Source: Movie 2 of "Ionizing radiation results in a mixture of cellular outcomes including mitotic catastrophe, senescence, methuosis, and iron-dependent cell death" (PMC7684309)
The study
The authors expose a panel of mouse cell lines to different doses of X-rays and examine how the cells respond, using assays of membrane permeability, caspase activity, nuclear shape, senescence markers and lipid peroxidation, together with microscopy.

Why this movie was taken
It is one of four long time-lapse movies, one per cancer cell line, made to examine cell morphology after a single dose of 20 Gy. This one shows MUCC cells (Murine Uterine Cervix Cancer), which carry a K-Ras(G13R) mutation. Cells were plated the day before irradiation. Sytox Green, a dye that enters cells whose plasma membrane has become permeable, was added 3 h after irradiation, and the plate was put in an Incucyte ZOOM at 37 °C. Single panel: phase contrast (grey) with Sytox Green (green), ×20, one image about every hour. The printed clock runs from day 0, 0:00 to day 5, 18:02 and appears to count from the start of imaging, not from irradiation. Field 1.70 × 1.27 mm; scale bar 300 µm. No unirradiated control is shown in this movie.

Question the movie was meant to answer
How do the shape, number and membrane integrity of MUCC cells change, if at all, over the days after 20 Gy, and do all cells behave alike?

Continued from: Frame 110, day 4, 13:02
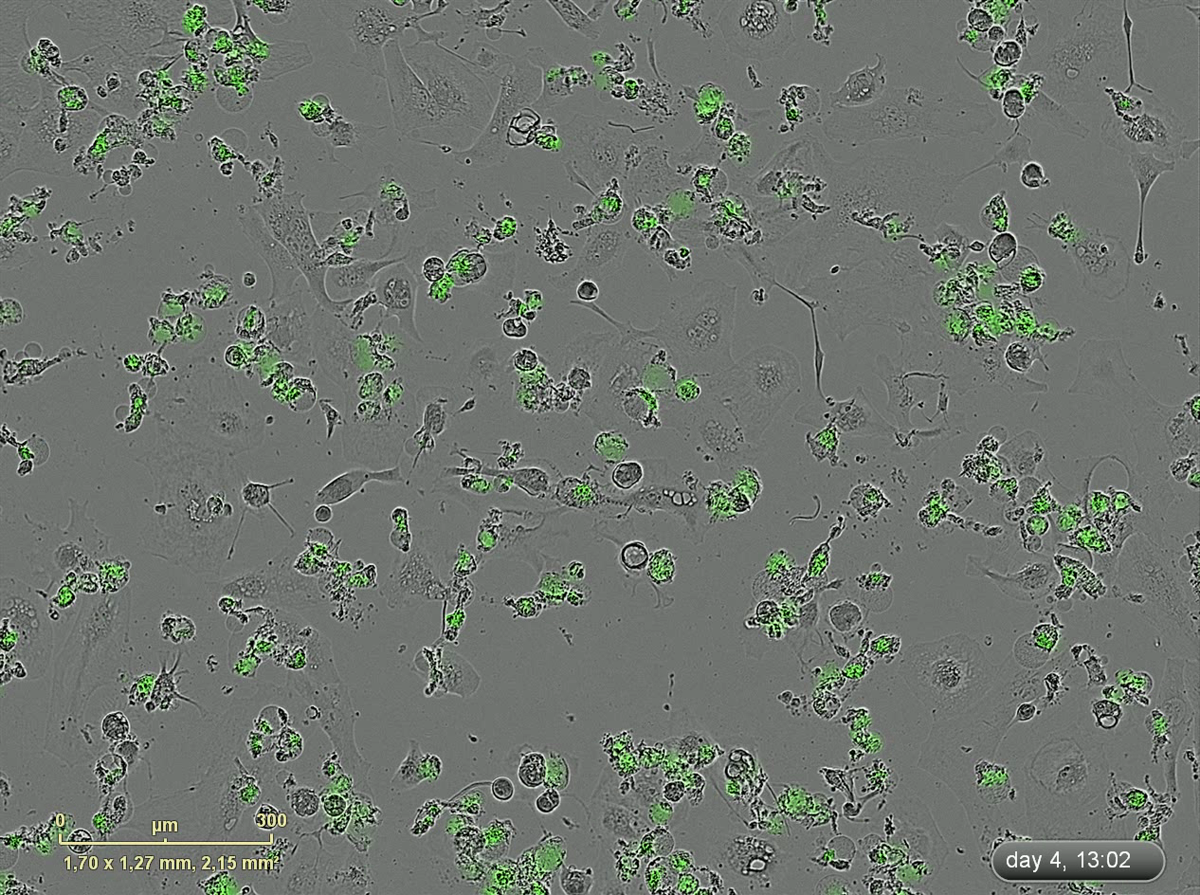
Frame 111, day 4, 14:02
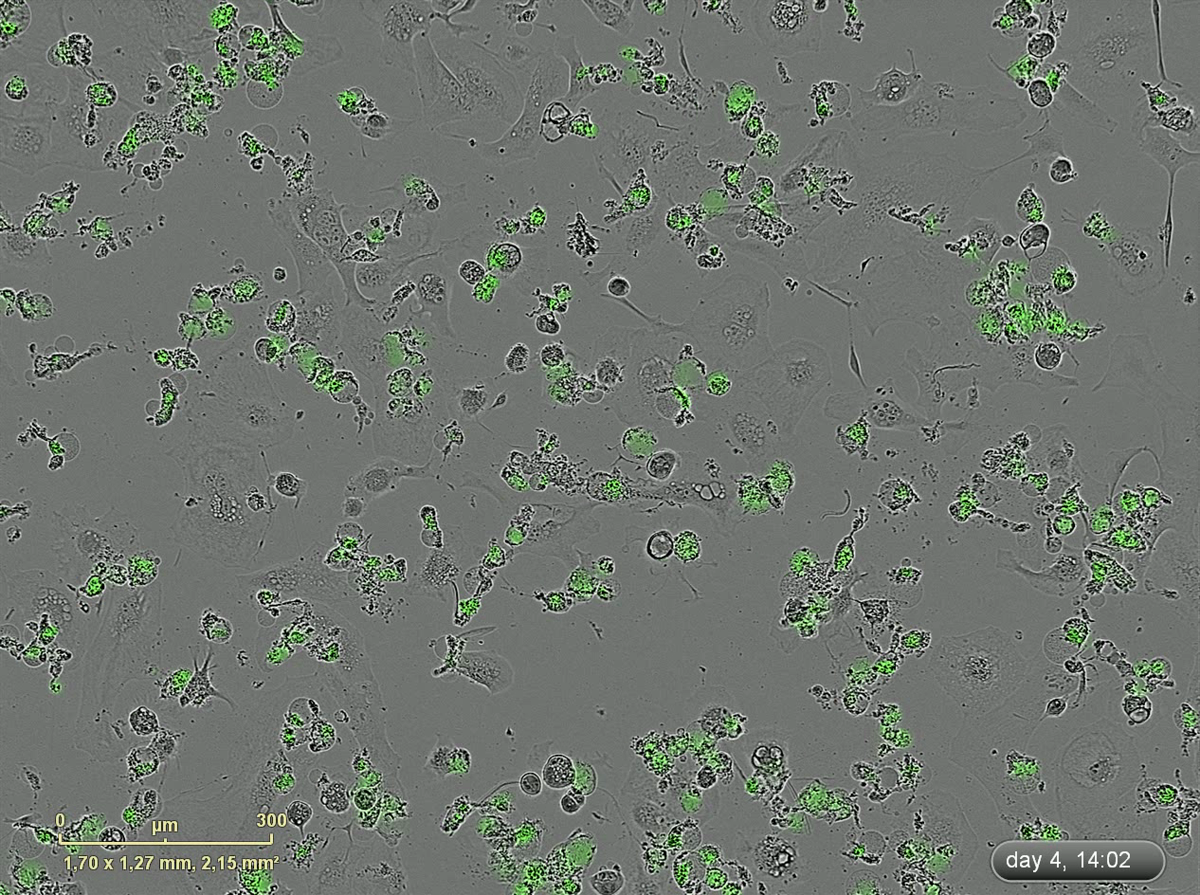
The irradiated MUCC cells are still collapsing one at a time, with several fast executions in this hour while neighbours respread. Beside the older corpses left of the central pair, a smooth, tailed cell broke into a string of blebs. Farther up and left, a flat cell became a dark, knobbly body, and one at the top of the lower-centre corpse cluster contracted similarly. Right of centre, a round cell drew in its pale skirt and turned spiky. All four remain largely Sytox-free, consistent with apoptosis-like contraction before leakage; the spiky cell could still recover.

The tethered cell beside the central corpse has again lost most of its skirt, leaving thin strands, probably retraction fibres. Its ring-like body persists without staining, so its attachment remains unstable. The vacuolated cell above it now shows fewer, larger vacuoles, suggesting fusion, and stays intact. Left of centre, the spindle cell flattened while its spiky neighbour withdrew its processes and rounded up: opposite adhesion changes side by side.

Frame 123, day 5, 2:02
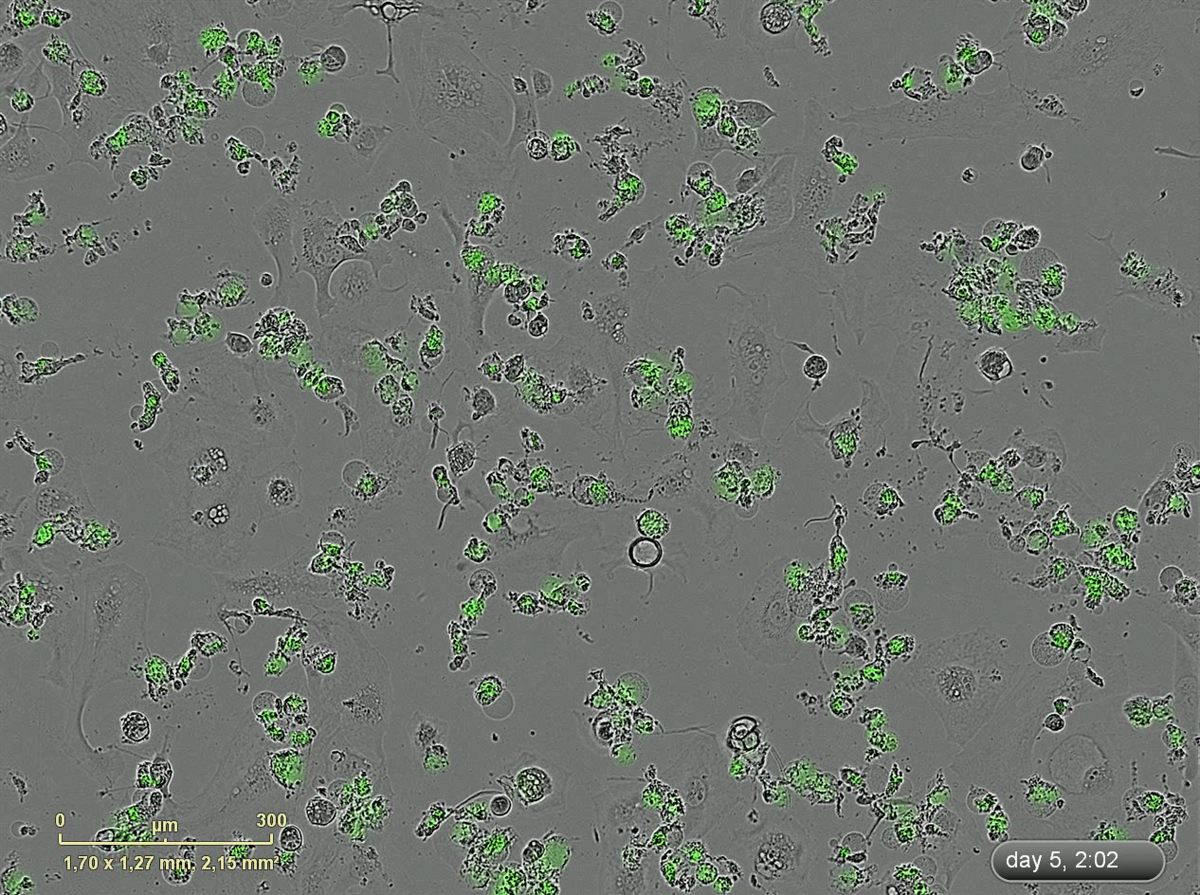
The irradiated MUCC cells continue to lose enlarged members one by one over these twelve hours, while others survive remodelling. Left of the lower centre, a cell that had spread into a broad disc was still flat at 18:02, compact by 20:02, and Sytox-positive by 22:02, when a pale vesicle was already swelling from it. Its membrane therefore failed within about four hours of leaving the flat state, and ballooning and dye entry began within the same hour, probably as osmotic swelling of a dead cell.

The tethered central cell repeatedly spread thin arms and still excludes Sytox. The neighbouring corpse travelled around its ring-edged vacuole, probably dragged by adhesion to the moving cell. That compartment stayed round and clear inside and widened slowly, from about 30 to 35 µm, as a filling vacuole would. The cell above lost its large vacuoles by 18:02 and remains flat, again showing reversible vacuolation. Right of centre, a tailed cell has stayed round and unstained since about 20:02. Broad survivors persist, with no evident regrowth.

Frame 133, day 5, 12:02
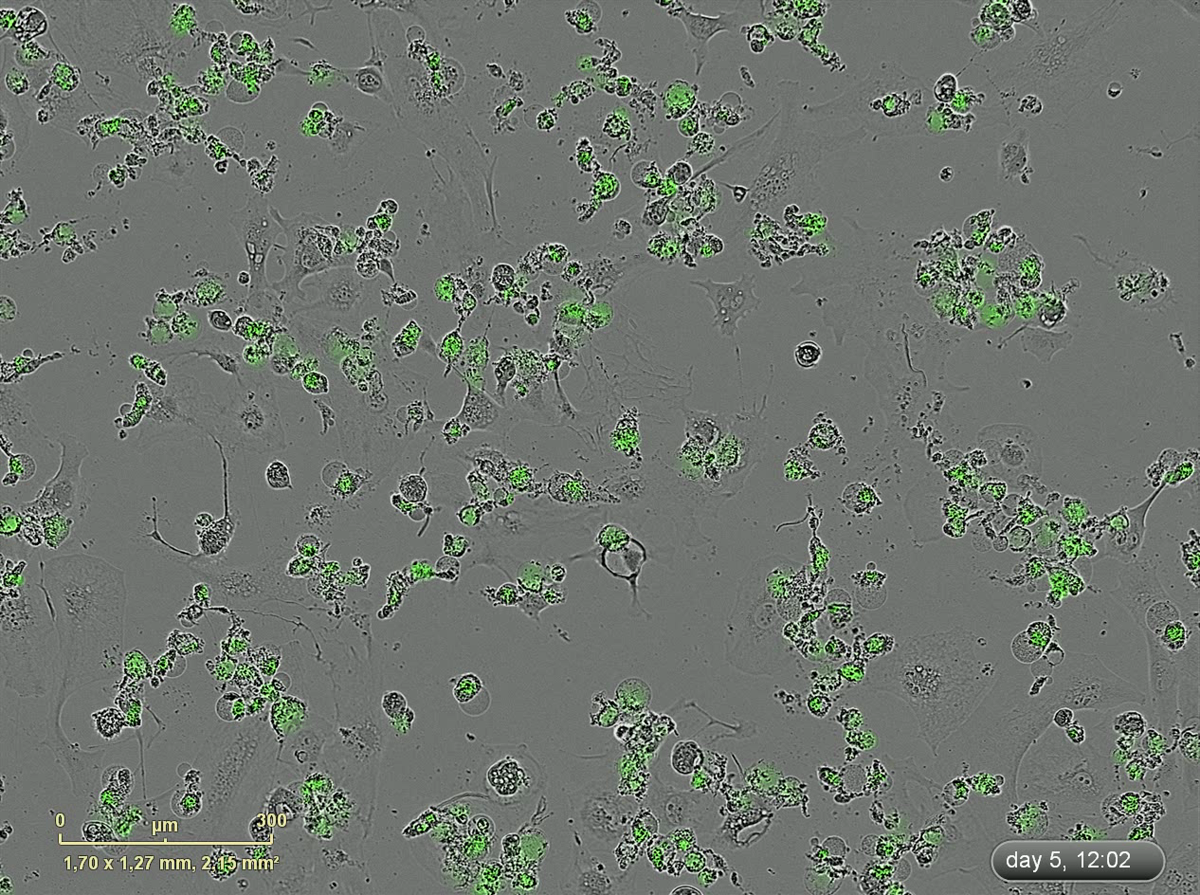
A long, flat MUCC cell right of centre seems to pull itself apart without rounding up. It stretched, by 9:02 was two spread bodies joined by a thin strand, and by 12:02 had become a star-shaped cell above and a second cell that moved onto the corpses below, both Sytox-negative. Opposing traction may have split a multinucleate giant without mitosis, or two overlapping cells separated; unmarked nuclei leave this open.

The tethered central cell's clear compartment swelled faster, from an inner width of about 35 µm at 4:02 to 50 µm by 9:02. Grey material lay across it from about 8:02, and by 12:02 it was pulled into an angular frame between thick arms. It has not collapsed, so it has not simply emptied: a large vacuole deformed by traction fits, but so would a cell stretched around an opening. The cell itself still excludes Sytox.

Death continues. The round tailed cell right of centre turned compact and granular by 7:02, and a branched cell below it collapsed around 4:02–5:02; both remain largely unstained. At left, a vacuolated flat cell contracted onto long arms, its fate open. Several broad giants persist.

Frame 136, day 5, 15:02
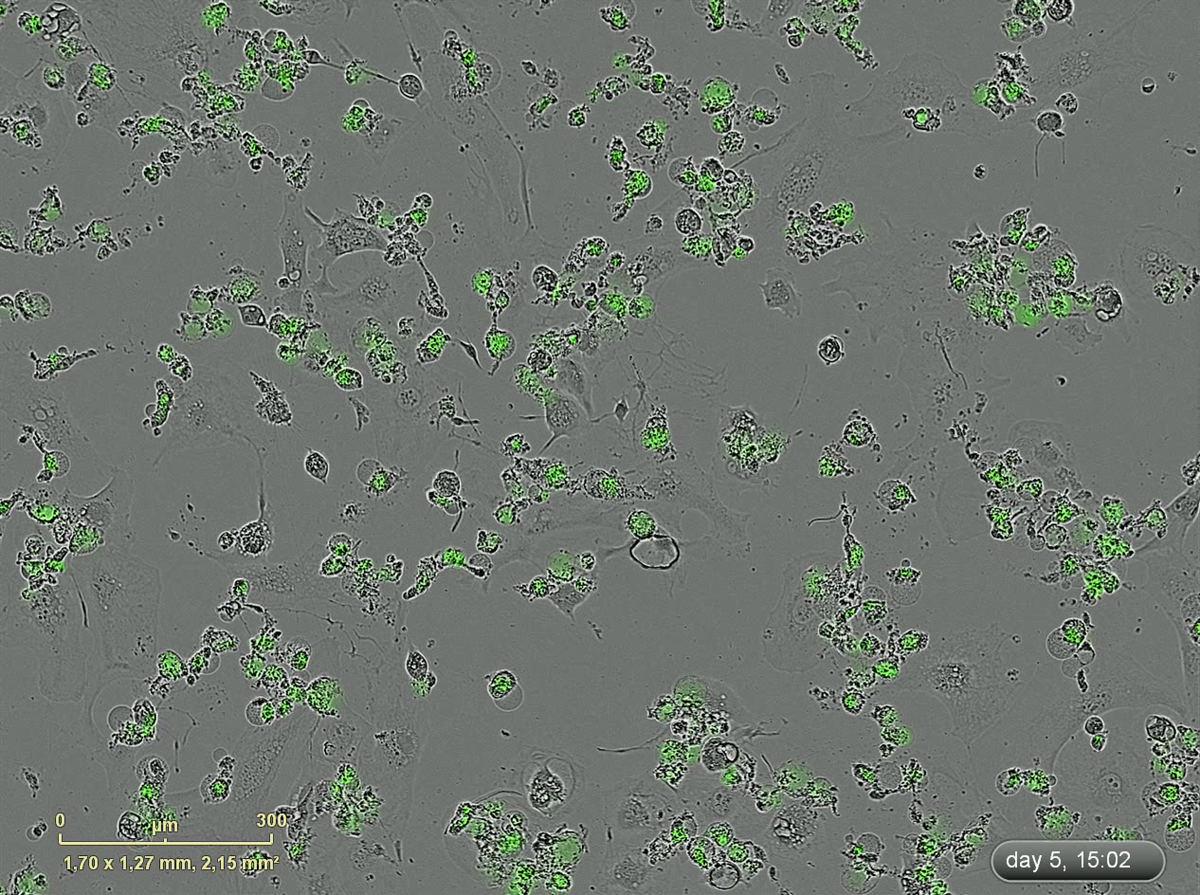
Near the centre, a surviving MUCC cell seems to shed pieces of itself. Wedged among corpses, it stretched long processes by 13:02, reached between two small bodies at 14:02, then shortened by 15:02, leaving unstained diamond-shaped bodies with thin strands. These are probably cytoplasmic fragments torn off by traction and resealed, though small neighbouring cells remain possible.

The tethered cell's clear compartment became smoother again by 13:02 and a wider oval about 70 µm long by 15:02, as its arms withdrew and the grey patch across it faded. A persistent compartment or opening, pulled angular by the arms and relaxing when they let go, fits this reversal.

Death continues. Right of centre, a flat cell carrying Sytox-positive remnants collapsed between 13:02 and 14:02; at left, an elongated cell became a dark, largely unstained cluster in the next hour. The star-shaped product of the apparent split drew in its points, while an upper-right cell rounded up on thin tethers; both still exclude Sytox, so their fates are open.

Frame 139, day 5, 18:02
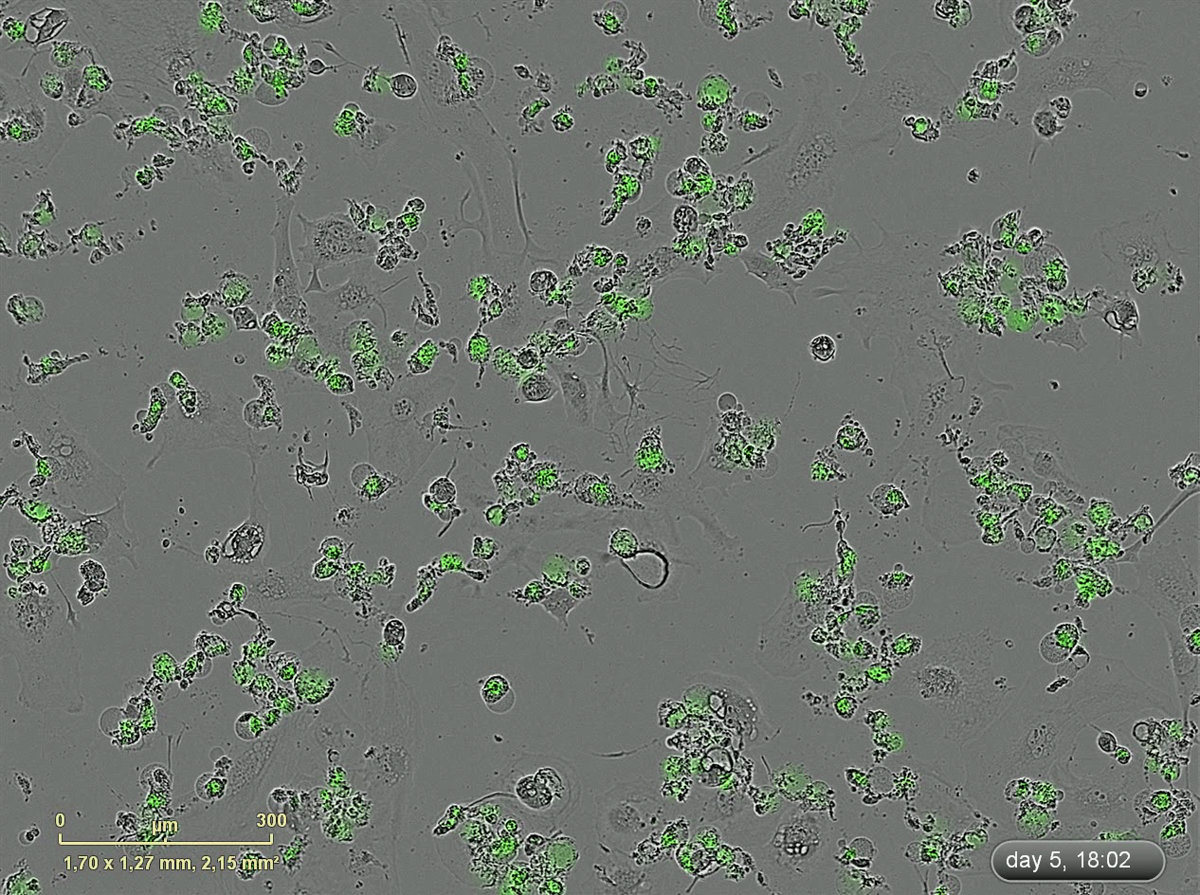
The last surviving MUCC cells still round, respread or die independently, with no sign that the population is regrowing. Near the centre, a flat cell became lens-shaped by 16:02, was round at 17:02 and partly flattened by 18:02, undivided and unstained; mitotic slippage or restored adhesion fits. The star-shaped cell at the upper right of centre shifted onto nearby corpses and spread again.

The tethered cell's oval narrowed toward the neighbouring corpse into a teardrop by 18:02, its rim thick on one side and thin on the other but almost continuous. It has deformed rather than plainly torn, so a large vacuole and a tension-bearing loop around an opening both remain possible; Sytox still stays out. The diamond-shaped bodies moved and extended processes, so "fragments" was too confident: they may be small living cells, though cytoplasmic fragments can also crawl.

At far left, a dark, unstained cluster appeared within the final hour, probably a collapsed flat cell. The cluster left of centre formed earlier ballooned, fitting secondary necrosis. Broad, intact giants remain among widespread Sytox-positive remnants, but without an unirradiated control, dose-specific effects cannot be isolated.

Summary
MUCC cells sense X-ray DNA breaks and, from other work, checkpoints then delay mitosis. Growth and adhesion can continue meanwhile, so cells enlarge before their fate is settled. At day 0, 0:00 the population was mostly small, compact, paired or in islands, and almost entirely Sytox-negative. Through day 1, 12:02 cells mainly spread: in two sampled areas their number stayed near 90–100. Mitotic attempts then failed visibly. Some cells rounded and flattened again with several nuclear bodies; others cleaved into two bodies that rejoined within an hour or two. Death was scattered by day 1, 12:02, widespread by day 2, 19:02, and continued cell by cell to the end. Cells typically contracted and blebbed, often within an hour and sometimes straight from a smooth sphere, then admitted Sytox about one to five hours later, which fits apoptosis with secondary necrosis; a few stained without visible fragmentation. Survivors became broad and flat, some near 200 µm, while others repeatedly rounded and respread. By day 5, 18:02 sparse, intact giants lay among corpses, with no regrowth evident.

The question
The movie answers partly. Shape clearly changes: compact cells at day 0, 0:00 give way to broad, granular or branched cells by day 3, 9:02. Number hardly changes through day 1, 12:02 in the sampled areas, so the fuller field reflects larger cells; later losses are plain but were not counted cell by cell. Membrane integrity fails in a growing share, from two Sytox spots at the start to roughly 150 stained objects by about day 4, 0:02. That total then levels off while collapses continue, because remnants fade or leave their places as new ones stain, so it underestimates cumulative death, as does the lag before leakage. Cells do not behave alike: neighbours die, respread or persist as giants at different times. Without an unirradiated control, caspase, senescence or DNA markers, cause, death route and senescence remain unproven.

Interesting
First, cleavage reverses. Cells became two rounded bodies and were one cell again an hour or two later, on day 0 at 21:02, day 1 at 16:02 and three times on day 3. Irradiated cells elsewhere also fail cytokinesis or fuse after dividing (PMC1479380). I am confident that the bodies rejoin, less so that this makes most giants, because other cells round and respread undivided, through slippage or lost adhesion. Imaging H2B with a membrane marker every few minutes would separate these.

Second, the lag from collapse to Sytox entry varies, from about one to five or more hours, and some cells stain without fragmenting. Different death routes may coexist, or secondary necrosis may vary in speed. I am fairly sure of the lag, unsure of the routes. A live caspase-3/7 reporter with Sytox, plus caspase and ferroptosis inhibitors, would test this.

Third, a surviving cell near the centre grew a clear, ring-edged compartment, visible inside it from day 3, 21:02, about 17 µm wide at day 4, 3:02, 35 µm at day 5, 2:02 and 50 µm by day 5, 9:02. It later deformed into an angle, an oval and a teardrop without clearly bursting. Growth from inside one cell favours a swelling vacuole; a loop around an opening is less likely but possible. Membrane and actin labels with fluid-phase dextran in 3D would distinguish them.

